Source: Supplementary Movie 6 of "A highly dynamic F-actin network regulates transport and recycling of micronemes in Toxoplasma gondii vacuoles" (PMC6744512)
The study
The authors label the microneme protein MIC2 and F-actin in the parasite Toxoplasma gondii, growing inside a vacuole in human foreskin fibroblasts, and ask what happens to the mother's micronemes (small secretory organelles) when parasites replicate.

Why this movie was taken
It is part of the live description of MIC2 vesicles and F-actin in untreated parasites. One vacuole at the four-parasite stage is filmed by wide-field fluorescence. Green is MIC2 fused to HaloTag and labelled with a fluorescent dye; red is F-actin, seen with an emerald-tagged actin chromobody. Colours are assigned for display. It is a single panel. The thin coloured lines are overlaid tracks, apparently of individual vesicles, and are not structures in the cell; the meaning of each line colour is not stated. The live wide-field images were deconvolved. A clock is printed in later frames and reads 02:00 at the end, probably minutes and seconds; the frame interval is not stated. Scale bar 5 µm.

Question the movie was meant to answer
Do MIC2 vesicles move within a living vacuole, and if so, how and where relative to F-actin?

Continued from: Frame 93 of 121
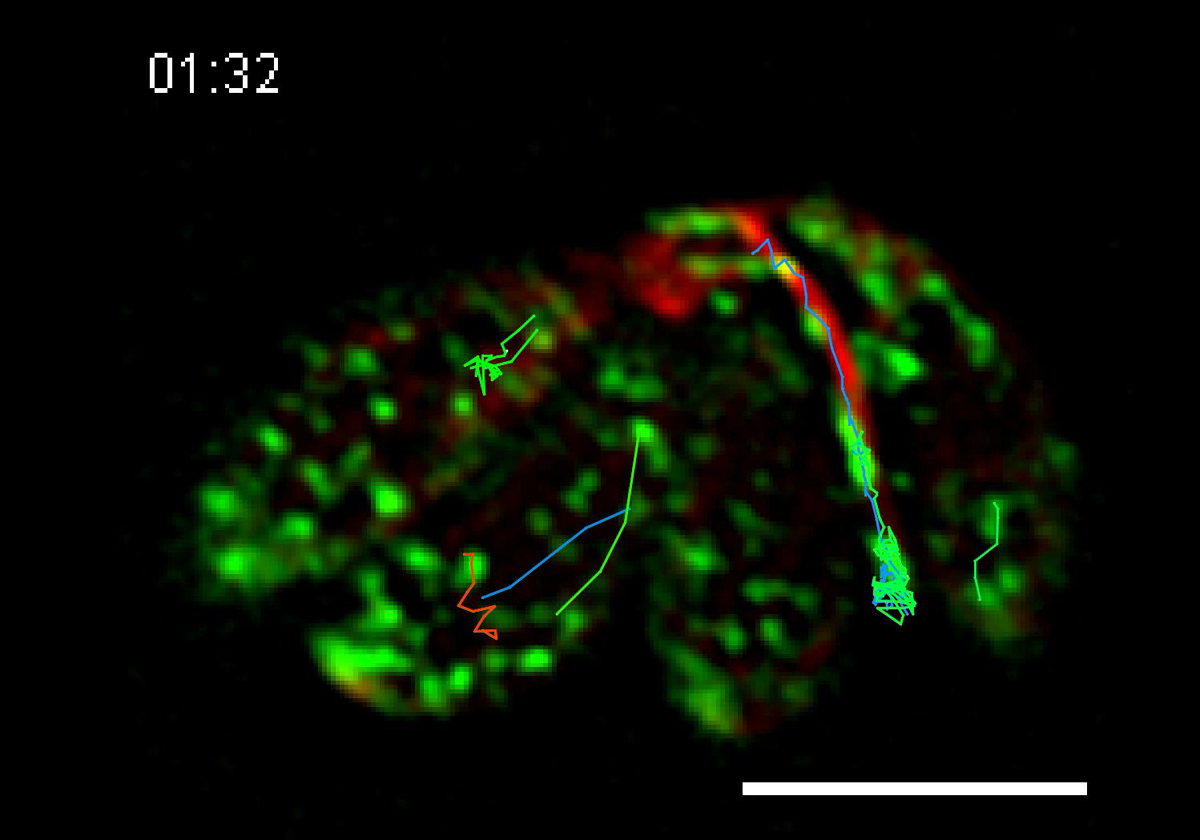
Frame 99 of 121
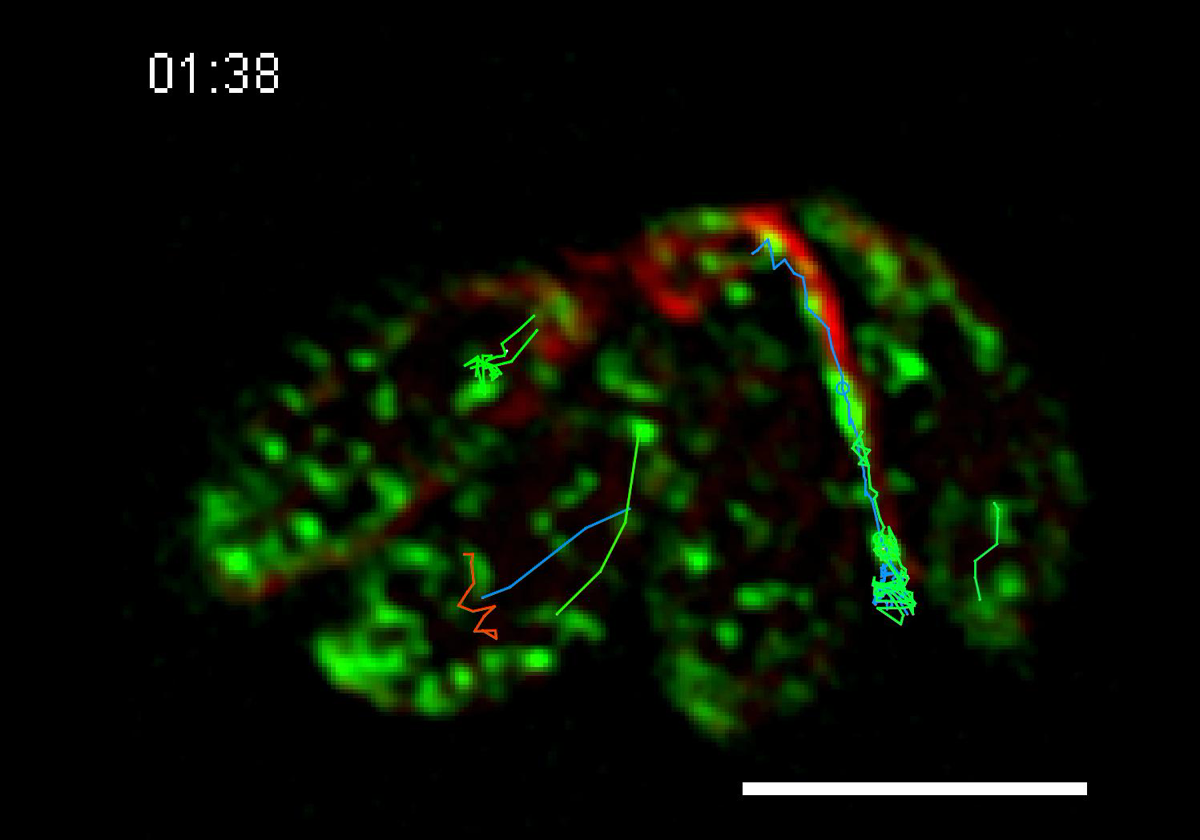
The MIC2 signal on the long actin strand keeps moving toward the basal bundle. Its marker covers about 0.9 µm by 01:38, averaging roughly 0.15 µm/s, with uneven steps and a slight backstep at 01:35. The elongated signal moves with it, so the displacement is real. The thick part of the strand ahead of it shortens at the same time: its end draws back about 0.8 µm toward the bundle, keeping close in front of the MIC2. Cargo and thick actin therefore move in step, as expected if retracting or flowing actin carries the vesicle. Dim F-actin still lies beside and behind the signal, so a motor stepping along that remaining strand, probably a myosin, is not excluded.

A second MIC2 signal stays at the basal edge of the track tangle, its marker shifting only locally. At least two vesicles or clusters therefore share this route, and only one is advancing, so release or motor engagement may be limiting.

In the leftmost parasite, a lengthwise F-actin line emerges from about 01:35 on the side facing its neighbour, but no vesicle visibly runs along it. The second parasite's basal punctum holds, while the spot at the end of its apical track fades without a visible departure.

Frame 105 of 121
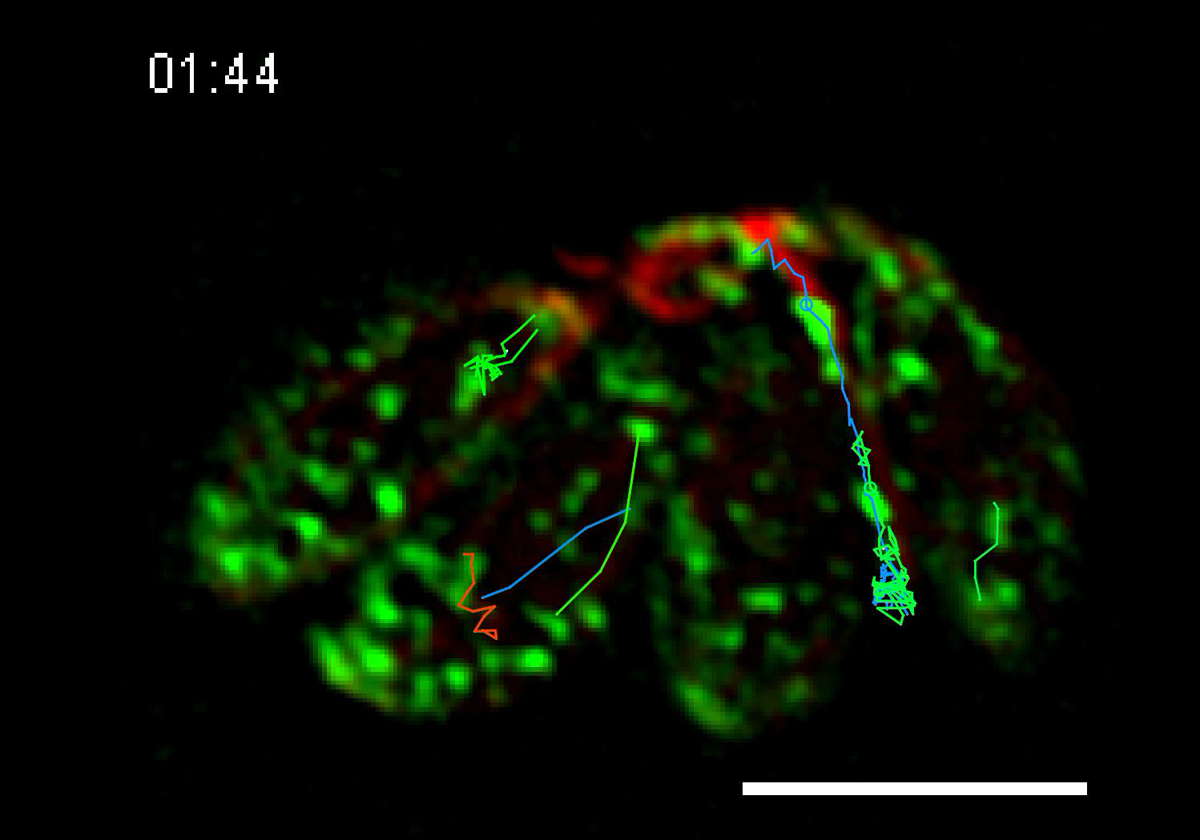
A second MIC2 vesicle or cluster now leaves the track tangle and follows the leading one along the long F-actin strand toward the basal bundle, so release from the tangle was delayed rather than blocked. The leader covers about 1.3 µm, fastest near 01:40 at roughly 0.4 µm/s, then slows, and at 01:42 it briefly separates into two bodies that travel on together. The follower covers about 0.85 µm, mostly by 01:41, then nearly stalls. An untracked smaller punctum ahead of both also seems to reach the bundle by 01:40. This looks like repeated basal-directed traffic on one actin route, possibly carrying micronemes toward the residual body.

The thick actin ahead of the leader keeps shortening, its end drawing back about 1 µm while staying within about half a micrometre of the MIC2, so actin contraction or flow could carry the leader. It cannot be the whole explanation. The follower moves by unequal steps on the dim actin left behind, which argues against the strand sliding as a rigid rod and fits separate motor engagement, probably by myosin. The second parasite's basal punctum still holds, so movement remains selective.

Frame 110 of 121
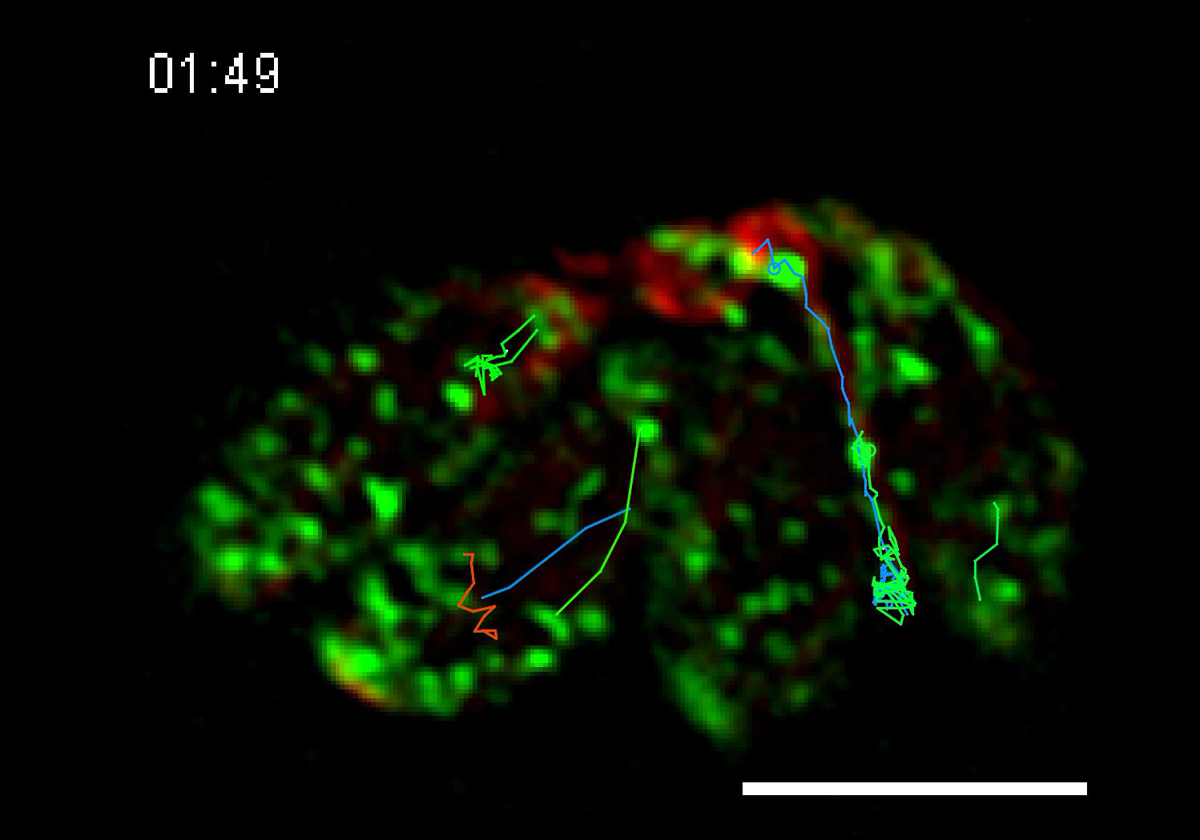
The leading MIC2 vesicle or cluster has reached the basal actin bundle, so this traffic delivers MIC2 to the probable residual body. Its marker covers about 0.7 µm by 01:49, in steps of roughly 0.1–0.25 µm, and turns along the bundle on arrival. The elongated signal rounds into one compact spot by 01:46–01:47, as if its trailing part caught up with a slowed front or vesicles in file bunched together. It now sits beside a second MIC2 spot overlapping actin.

The strand's thick actin withdraws into the bundle by 01:46–01:47, just ahead of the MIC2, so the leader's arrival and this withdrawal remain coupled. Dim F-actin persists behind, so the strand itself does not retract completely, and the bundle reshapes from an open loop to a more filled patch.

The follower advances about 0.75 µm by 01:47 on this dim strand, then stalls and slips back slightly while the leader keeps moving. That argues for separate motor engagement and tethering rather than one pull on the whole strand. The second parasite's basal punctum still holds. A compact MIC2 spot appears beside the leftmost parasite's tangle, perhaps through refocusing.

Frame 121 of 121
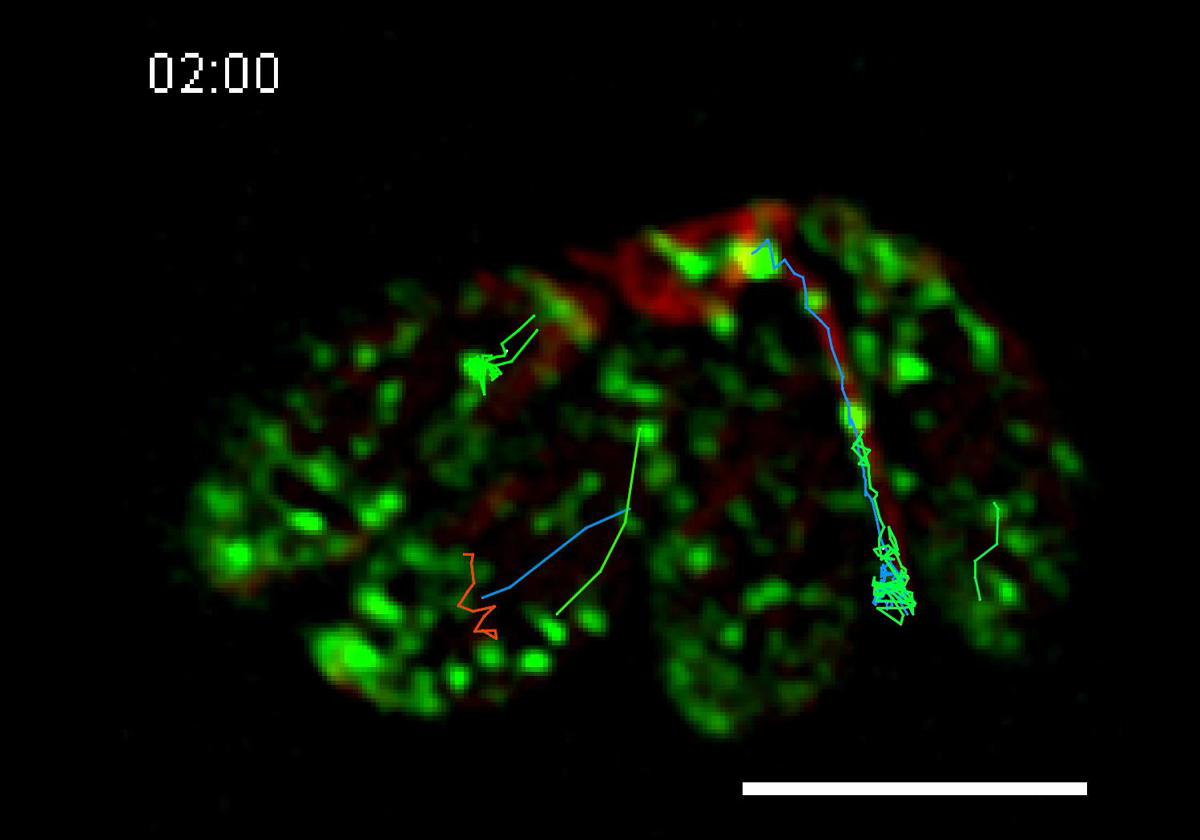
The F-actin strand continues to carry MIC2 toward the probable residual body, and the delivered MIC2 stays there. The leading vesicle or cluster reaches its track's end by 01:53, and a bright MIC2 spot then remains on the basal actin through 02:00, suggesting capture. The follower jitters until about 01:56, still bright after its marker disappears, then creeps about 0.5 µm basally by 02:00, so its stall was another pause. A smaller punctum well ahead of it creeps a similar distance over the last few seconds, probably a third cargo, though its earlier path is hidden by neighbouring MIC2.

From 01:54 the strand is clear again right down to the tangle and gains signal despite the overall fading, so it is being refilled with filaments or has come back into focus. Cargo moves basally on it with no thick actin withdrawing, which favours intermittent motor-driven transport, probably by myosin, for these later vesicles; the leader's trip, made in step with that withdrawal, is less certain. The second parasite's basal punctum and the apical stores persist, so most MIC2 stays put. The movie thus shows a few fast apical runs inside one parasite and slow, mainly basal traffic along inter-parasite F-actin; whether this MIC2 is then recycled to daughters is not shown here.

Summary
Four *Toxoplasma* tachyzoites, joined basally by F-actin at the probable residual body, keep most MIC2 in stable apical stores while moving a few vesicles or clusters at a time. In the second parasite from the left, vesicles make fast apical runs at 00:08–00:11 and 00:29–00:32 (2.5–3 µm, up to about 1.4 µm/s). A faint, short-lived actin band lies along the first path; no distinct cable underlies the second, which leaves a basal cluster that persists throughout.

A long F-actin strand runs in the gap between the third and rightmost parasites, probably in the vacuolar network. Small puncta move on or beside it both ways: one apically in the first seconds, others basally from about 00:56. MIC2 at its free end, in focus from about 00:26, stays mostly confined until about 01:16–01:20, then creeps basally, mostly at 0.1–0.4 µm/s, reaching the basal actin by 01:49–01:53, where MIC2 remains to 02:00. A second vesicle or cluster follows from about 01:39, with pauses. The strand's basal part thickens outward from about 00:35 to 01:00. From about 01:30 to 01:47 this thick part withdraws into the bundle just ahead of the leading MIC2, leaving a dim strand. Actin flow may carry the leader; intermittent motor transport, probably by myosin, better fits the follower.

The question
Yes, MIC2 vesicles move, and the movie shows this clearly: fast runs in frames 9–12 and 30–33, and basal traffic along the strand, strongest in frames 77–121. They alternate between confinement, movement and arrest, in both directions. The relation to F-actin is answered partly. Slow traffic follows visible inter-parasite actin, and one fast run coincides with a faint band, but much MIC2 near actin does not travel. Wide-field overlap cannot prove attachment. With no perturbation, the movie does not show that actin or myosin is required, or that MIC2 is recycled to daughters.

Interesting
1. The leading MIC2 and the end of the thick actin move basally together for over 2 µm, so cargo may ride flowing or contracting actin. I am confident of the coupling, not of the cause. Photobleached marks on the strand, tracked beside the vesicles, would separate flow from motor stepping.

2. Fast runs and slow creep may use different mechanisms. In other work MyoF moves along parasite actin at about 1.5 µm/s in vitro (PMC13120683), and actin-dependent Rab6 vesicle runs average 0.92 µm/s (PMC7880465), closer to the fast runs than to the creep. Confidence is low, with only two fast runs. Comparing many tracks after actin disruption or MyoF depletion would help.

3. Free-end MIC2 waits at least 50 s in focus, sheds a small punctum, then sends out two larger vesicles or clusters about 20 s apart, so release rather than the track may limit transport. Similarly, the second parasite's basal cluster persists for two minutes despite releasing a vesicle, so it may be a depot or a trafficking compartment. Golgi and endosome-like markers, pulse-chase Halo labelling and correlative electron microscopy could identify both.

